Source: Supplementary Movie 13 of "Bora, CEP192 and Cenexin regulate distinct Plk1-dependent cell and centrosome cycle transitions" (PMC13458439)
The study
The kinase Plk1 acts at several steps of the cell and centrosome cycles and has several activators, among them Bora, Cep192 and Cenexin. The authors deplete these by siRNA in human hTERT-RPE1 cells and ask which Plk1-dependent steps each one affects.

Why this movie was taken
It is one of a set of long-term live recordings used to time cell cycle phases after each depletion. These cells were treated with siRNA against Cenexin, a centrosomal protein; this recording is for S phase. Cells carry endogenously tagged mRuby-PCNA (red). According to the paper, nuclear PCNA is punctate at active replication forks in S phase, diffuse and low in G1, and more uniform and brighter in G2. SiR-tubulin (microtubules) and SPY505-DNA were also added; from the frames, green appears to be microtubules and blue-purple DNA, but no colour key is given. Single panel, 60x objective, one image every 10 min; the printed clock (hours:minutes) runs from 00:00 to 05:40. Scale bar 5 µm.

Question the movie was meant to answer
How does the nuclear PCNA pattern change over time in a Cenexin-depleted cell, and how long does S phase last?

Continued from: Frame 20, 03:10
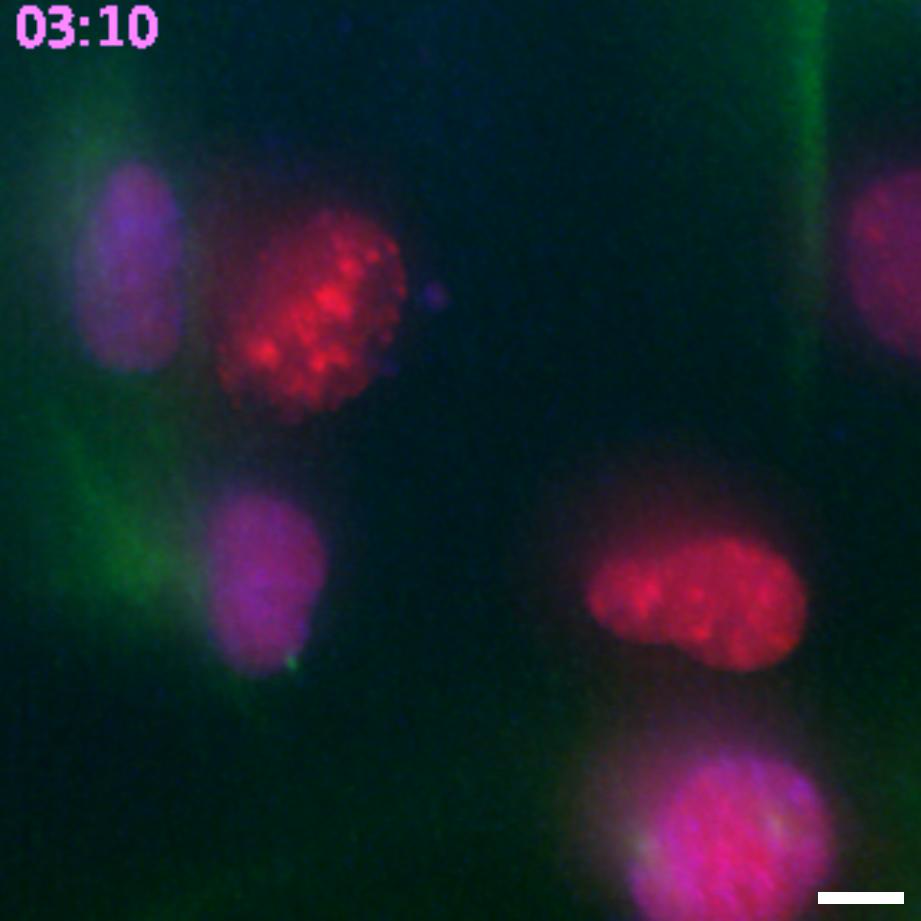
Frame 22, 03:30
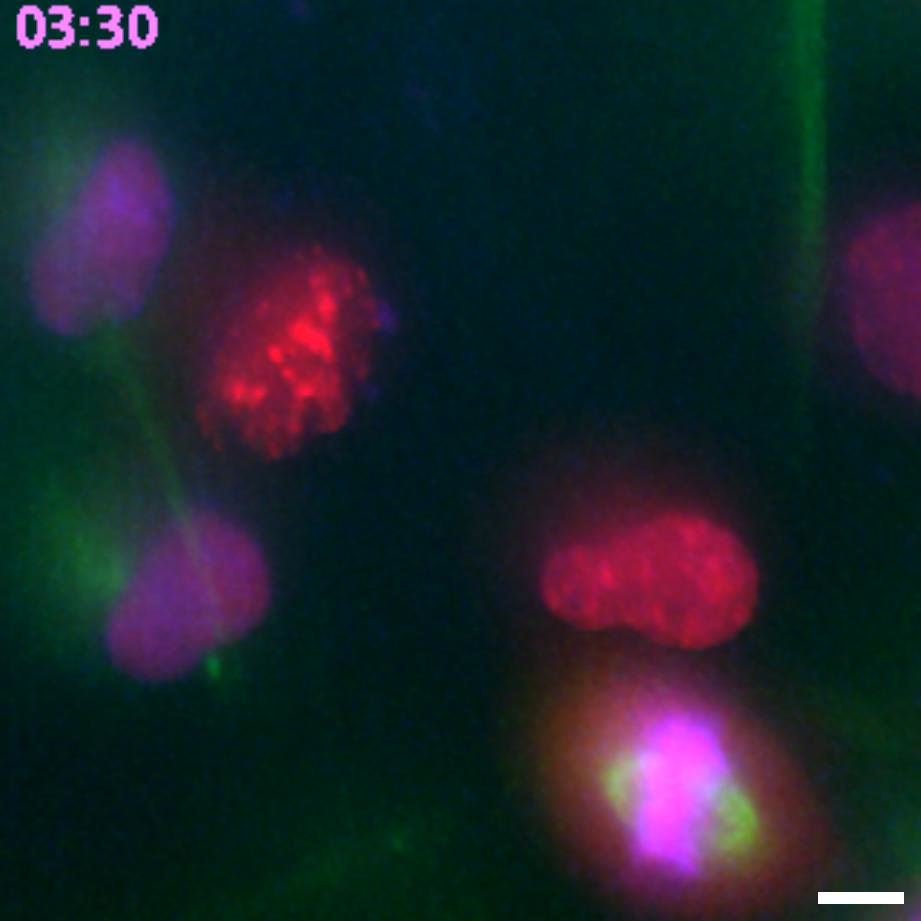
The large neighbour has broken down its nuclear envelope and built a bipolar spindle within 20 min of apparent prophase, confirming mitotic entry. By 03:20 PCNA has spread through the cytoplasm and two dense microtubule halves flank chromosomes, some still near one pole. By 03:30 these have gathered into a thick, more compact plate, so kinetochore capture and congression are probably nearly complete. Whether this is full metaphase is uncertain.

The S-phase neighbour keeps large, joined PCNA clusters, consistent with mid-to-late S; foci have lasted at least 3 h 30 min. Its DNA-positive body sat apart from the nucleus at 03:10 and 03:20 before touching its rim again, so it is not a bleb; a micronucleus or a dye-stained particle remains possible. The lobed nucleus has somewhat fainter patches but is still clearly more granular than the G1 nuclei, so replication probably continues there.

The daughters remain in G1. Since 03:20 a thin tubulin fibre has run from the upper daughter across the lower nucleus to the midbody remnant. It may be a cell edge or process, but a persistent bridge is possible, so my earlier inference of completed abscission is less secure.

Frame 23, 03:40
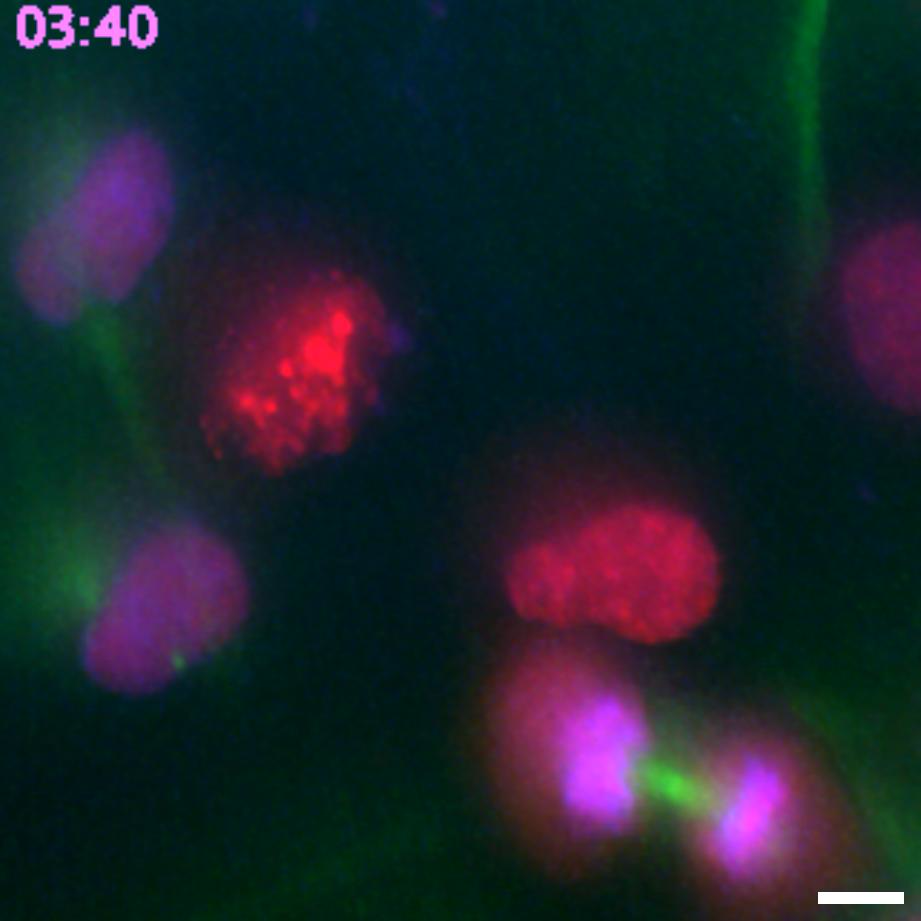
The large neighbour has gone from chromosome congression to telophase and cytokinesis within 10 min. Two chromatin sets now lie about 9 µm apart, the polar spindle halves are gone, and one compact microtubule bundle joins two separate cell bodies, as when a furrow gathers the central spindle. Its envelope broke down between 03:10 and 03:20 and anaphase began after 03:30, so alignment and checkpoint release took roughly 10–30 min, with no sign of a prolonged arrest. No DNA is visible in the bridge; the sets look unequal in width, probably because of tilt, though missegregation cannot be excluded. PCNA remains largely cytoplasmic, so nuclear import is not yet evident.

The S-phase neighbour's PCNA has fused further into one dominant cluster with smaller foci, consistent with late-replicating domains; foci have lasted at least 3 h 40 min. The lobed nucleus is at its most even so far, yet still patchier than the G1 nuclei, so an S-to-G2 transition is not established.

The earlier daughters remain in G1. The fibre from the upper one no longer ends on the midbody remnant but runs past it to one side, favouring a process or cell edge over a persistent bridge.

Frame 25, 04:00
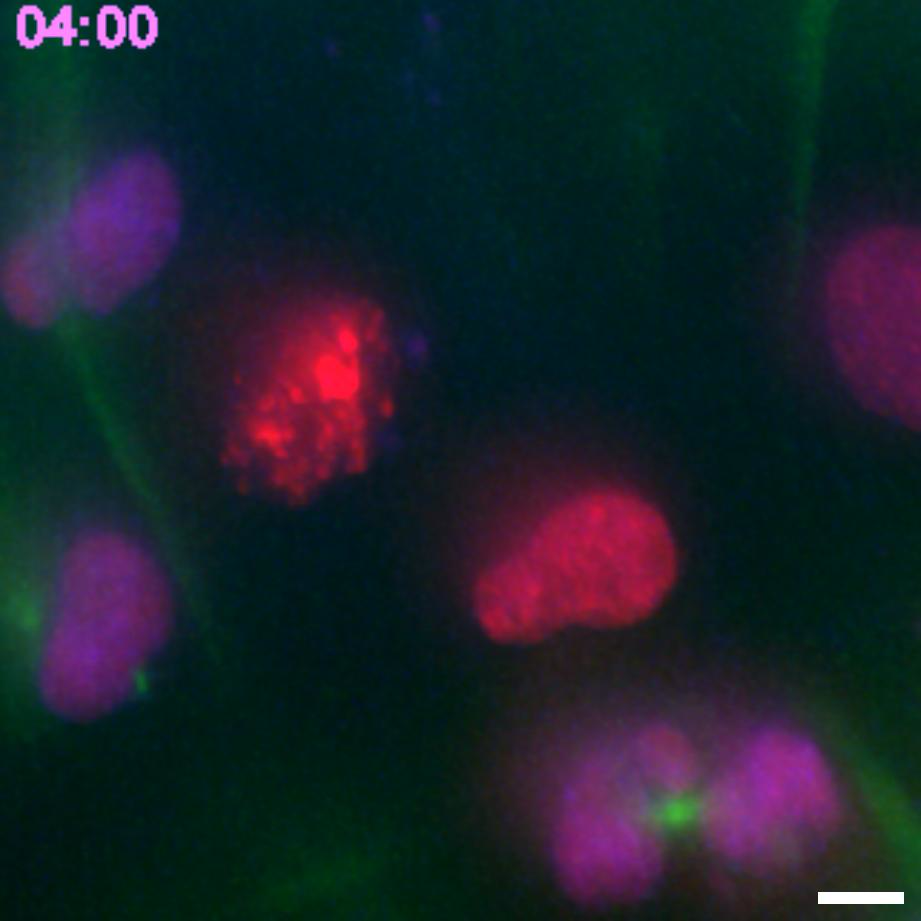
The second pair of daughters is leaving mitosis on much the same schedule as the first. By 03:50 PCNA has concentrated over both chromatin masses, so envelopes have probably sealed and resumed import, and by 04:00 the nuclei are larger and dimmer as chromatin decondenses. The intercellular bundle has compacted into a short midbody; abscission is not evident. The main nuclei now look similar in size, supporting tilt over gross missegregation at 03:40, but one has a rounded PCNA-positive lobe beside the midbody, either part of a folded nucleus or a separate micronucleus.

The S-phase neighbour keeps its dominant PCNA cluster and many smaller foci, so late replication continues; foci have lasted at least 4 h. The lobed nucleus remains bright and finely patchy, more like a replicating nucleus than an even G2 one.

The older daughters stay in G1. As the lower nucleus moves away, the tubulin fibre passes beside it and misses the midbody remnant, further favouring a cell process over a bridge. The upper nucleus, a smooth ellipse until about 03:20, is now pinched into two lobes. Its total area has changed little, so it is probably deforming as the cell migrates, although a second nucleus emerging from beneath it cannot be excluded.

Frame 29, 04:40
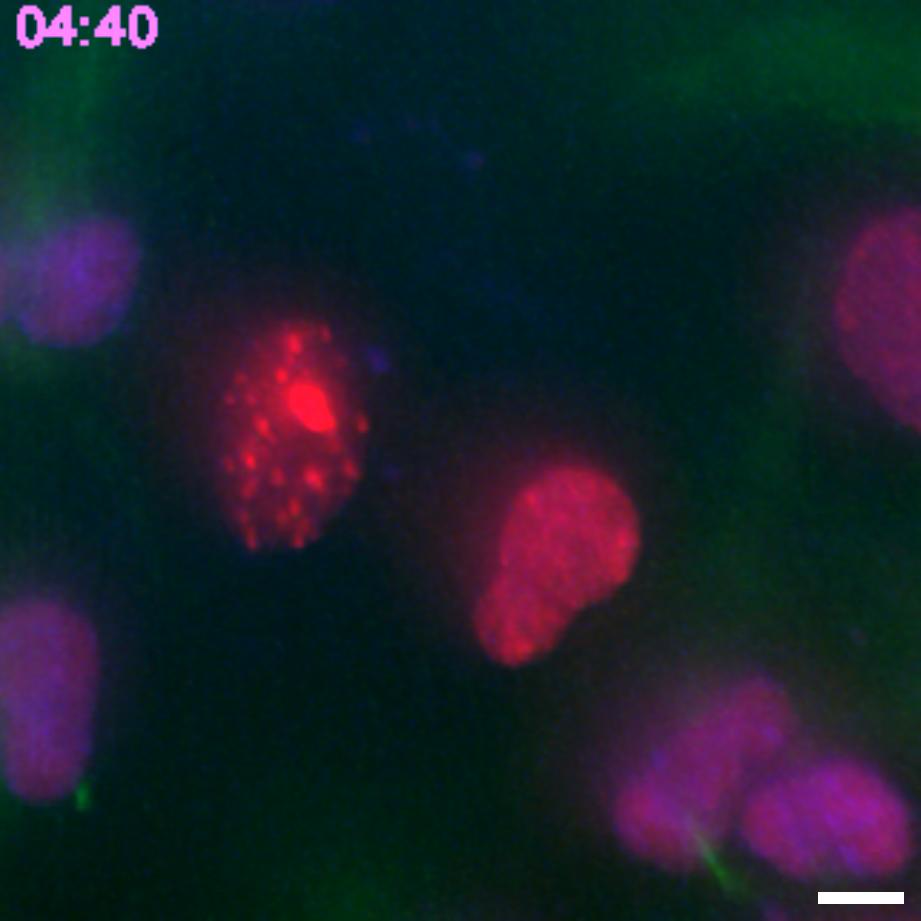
The S-phase neighbour is working through late S. Its crowded PCNA foci have thinned stepwise into fewer, well-separated spots, as expected when most forks have finished and PCNA is unloaded from completed DNA. One dominant cluster persists as a compact oval, about an hour after it first stood out. It is probably a large heterochromatin block; the inactive X, which replicates late in RPE1 cells (PMC10442229), is one candidate in these female cells, but nothing here identifies it. Foci have now lasted at least 4 h 40 min, and S phase is not over.

The newer daughters are in early G1, with diffuse PCNA. Their nuclei have drawn slightly closer, from about 8.5 to 7.5 µm, while the midbody bundle has thinned and slid to their flank, as in the first pair; abscission is unresolved. The lobe beside the midbody now looks continuous with its nucleus, favouring a folded nucleus over a micronucleus.

The lobed neighbour keeps small PCNA patches, some brighter than at 04:00, so it is probably still in S phase. The older daughters show no foci about 4.5 h after anaphase; their tubulin fibre has faded while the midbody remnant persists, further weakening the bridge reading.

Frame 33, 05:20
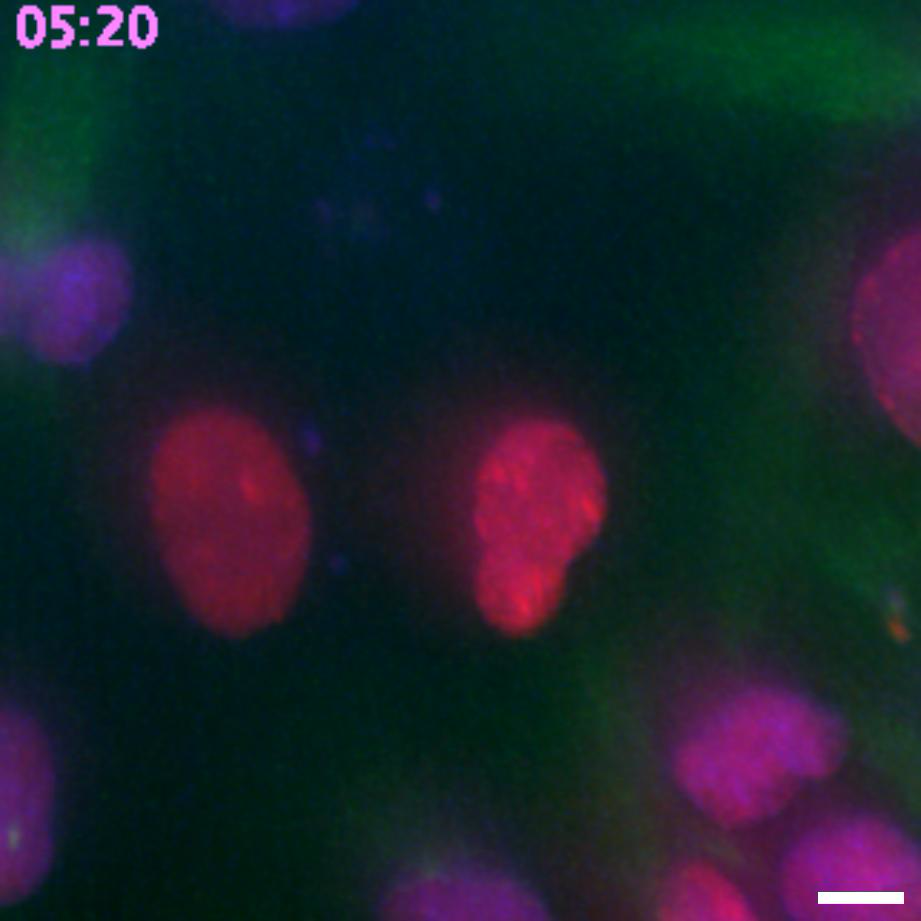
The S-phase neighbour is finishing replication. The scattered foci fade first, most of them between 04:50 and 05:00. The dominant oval then shrinks to a small spot that is still distinct at 05:20, so replication there is almost but not quite over. As the foci vanish, the nucleoplasm becomes more even and briefly a little brighter, by less than 10%, as expected if clamps unloaded from finished DNA rejoin the soluble pool. Fading in this order suggests the large block was among the last regions replicated. Foci have now lasted at least 5 h 20 min, counting the weak ones present from the first frame. This cell nearly completes S phase under Cenexin siRNA, but its unseen onset leaves any delay untested.

The lobed neighbour still has PCNA patches, some brighter than before, so it is probably still replicating, though folding and focus add to its texture. Another nucleus, only partly in view at the field's edge, carries PCNA beads along its rim and is probably also in S phase. The older daughters remain in G1 without foci about 5 h after anaphase. The newer daughters also lack foci, and their midbody bundle has faded almost from view, leaving abscission unresolved.

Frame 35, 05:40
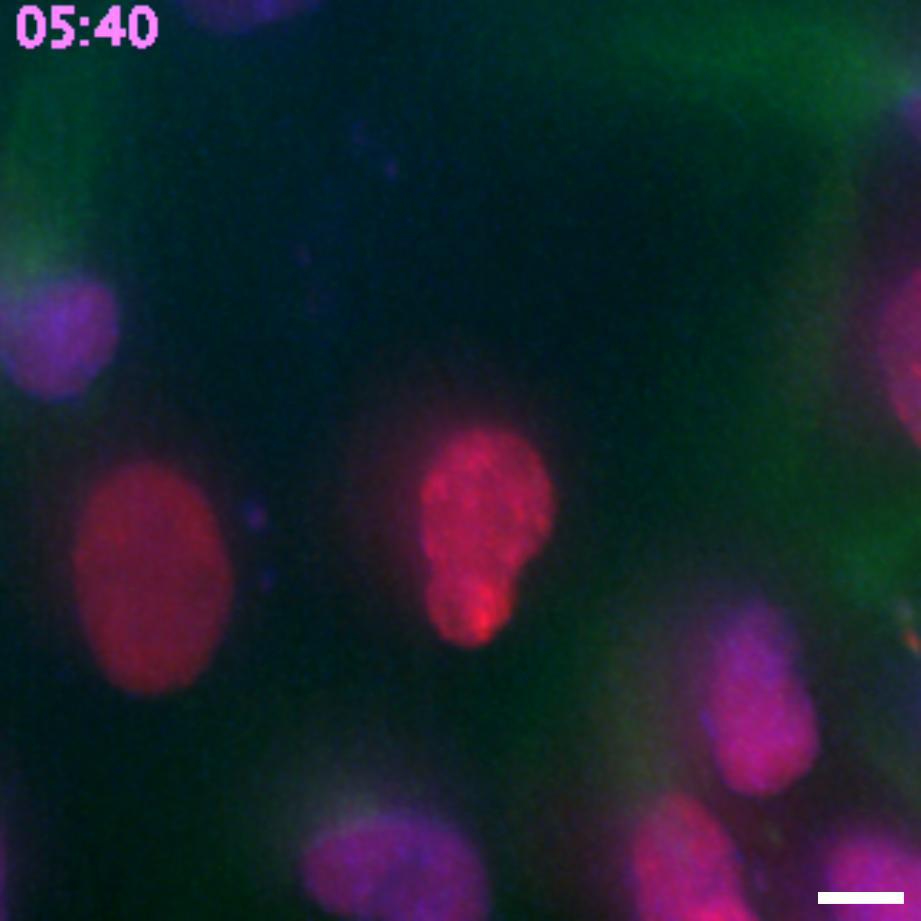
The S-phase cell has now completed replication and entered G2. Its last PCNA spot, still visible at 05:20, is gone by 05:30, and the nucleus stays even at 05:40. Its crisp edge and the neighbour's visible PCNA texture argue against focus loss. A dim, even nucleus alone could suggest G1, but hours of foci with no intervening mitosis identify G2; the brighter G2 level has not yet developed. S phase therefore ends at 05:20–05:30, and since foci were present from the first frame it lasted at least 5 h 20 min. In the paper's control recording, one nucleus goes through the same sequence, from weak foci through large clusters to an even nucleus, with its last foci at about 04:20. Its S-phase onset is not seen either, so the two lower limits do not show a delay. Residual Cenexin also limits what this says about depletion.

Two small DNA-positive bodies still move with this cell and carry little PCNA. They could be micronuclei, but similar dots lie away from nuclei in this field and beside the nucleus in the control recording, so dye-stained particles are also possible.

The lobed nucleus loses most of its larger upper patches, but the spot in its smaller lobe persists and brightens. That favours continuing replication over G2, though thicker folding could contribute.

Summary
PCNA clamps DNA polymerases to their template, so its foci mark active replication. In this Cenexin siRNA-treated field, one neighbouring cell already has many weak nuclear foci at 00:00 and is therefore already in S phase. Its foci change little until about 01:10, sharpen by 01:40, then enlarge and brighten around 02:00–02:40. Large clusters dominate from about 03:10, probably reflecting a shift from early-replicating euchromatin to late-replicating heterochromatin. Scattered foci fade between about 04:40 and 05:00, and the last large cluster shrinks and disappears by 05:30. Clamps are probably unloading from finished DNA as the cell enters G2. A lobed neighbour stays patchy throughout and is probably in S phase for as long as it is seen.

Two other cells divide. The central cell goes from metaphase at 00:00 through anaphase at 00:10 to cytokinesis at 00:20. The large neighbour loses its nuclear envelope at 03:10–03:20 and reaches telophase by 03:40. In both pairs PCNA spreads through the cytoplasm, then returns to the reforming nuclei as import resumes. The first daughters migrate apart and exchange places; neither pair shows foci while followed, consistent with G1.

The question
Partly. The neighbouring cell's nuclear PCNA goes from weak foci (00:00) to sharper fine foci (01:40), larger, brighter foci (02:00–02:40), a dominant cluster with smaller foci (04:00), then an even, dim nucleus (05:30–05:40). S phase ends at 05:20–05:30 and lasts at least 5 h 20 min. Its onset is not seen, so total duration cannot be measured. The cell in the paper's control S-phase recording shows the same order of patterns and loses its last foci at about 04:20–04:30, also with onset unseen. For scale, S phase averaged 7.2 h in HeLa cells followed by PCNA (PMC3447815). This cell can progress through and finish replication under treatment. With one cell per condition, two lower limits and no measure of remaining Cenexin, the movie cannot show whether S phase is normal or delayed.

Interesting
1. One large PCNA cluster (04:00) outlasts nearly all other foci. It could be a late-replicating heterochromatin block; the inactive X is only one candidate. Large late clusters also appear in the control recordings, so it is probably not an effect of depletion. I am fairly sure it replicates late, but not of its identity. XIST RNA FISH or H3K27me3 staining with an EdU pulse would test this.

2. Two DNA-positive bodies travel with the S-phase cell, carrying little PCNA. They may be micronuclei with poor import or replication, but similar dots lie elsewhere in this field and beside the control nucleus, so dye-stained particles are equally possible. Lamin B1, EdU and centromere staining would test this, and counts in control cells would show whether depletion matters.

3. Daughters of both divisions have lobed nuclei. In the first pair, one is bilobed soon after mitosis (01:10), while its sister stays smooth until about 03:20 and then pinches into two lobes (03:40–04:00). The later lobing probably reflects nuclear deformation during migration; the early lobing, also seen in the second pair (04:00), could be folding during reassembly, a segregation error, or overlap with a separate body. Confocal z-stacks with lamin and kinetochore markers, compared with control and Cenexin-rescued cells, could separate these.

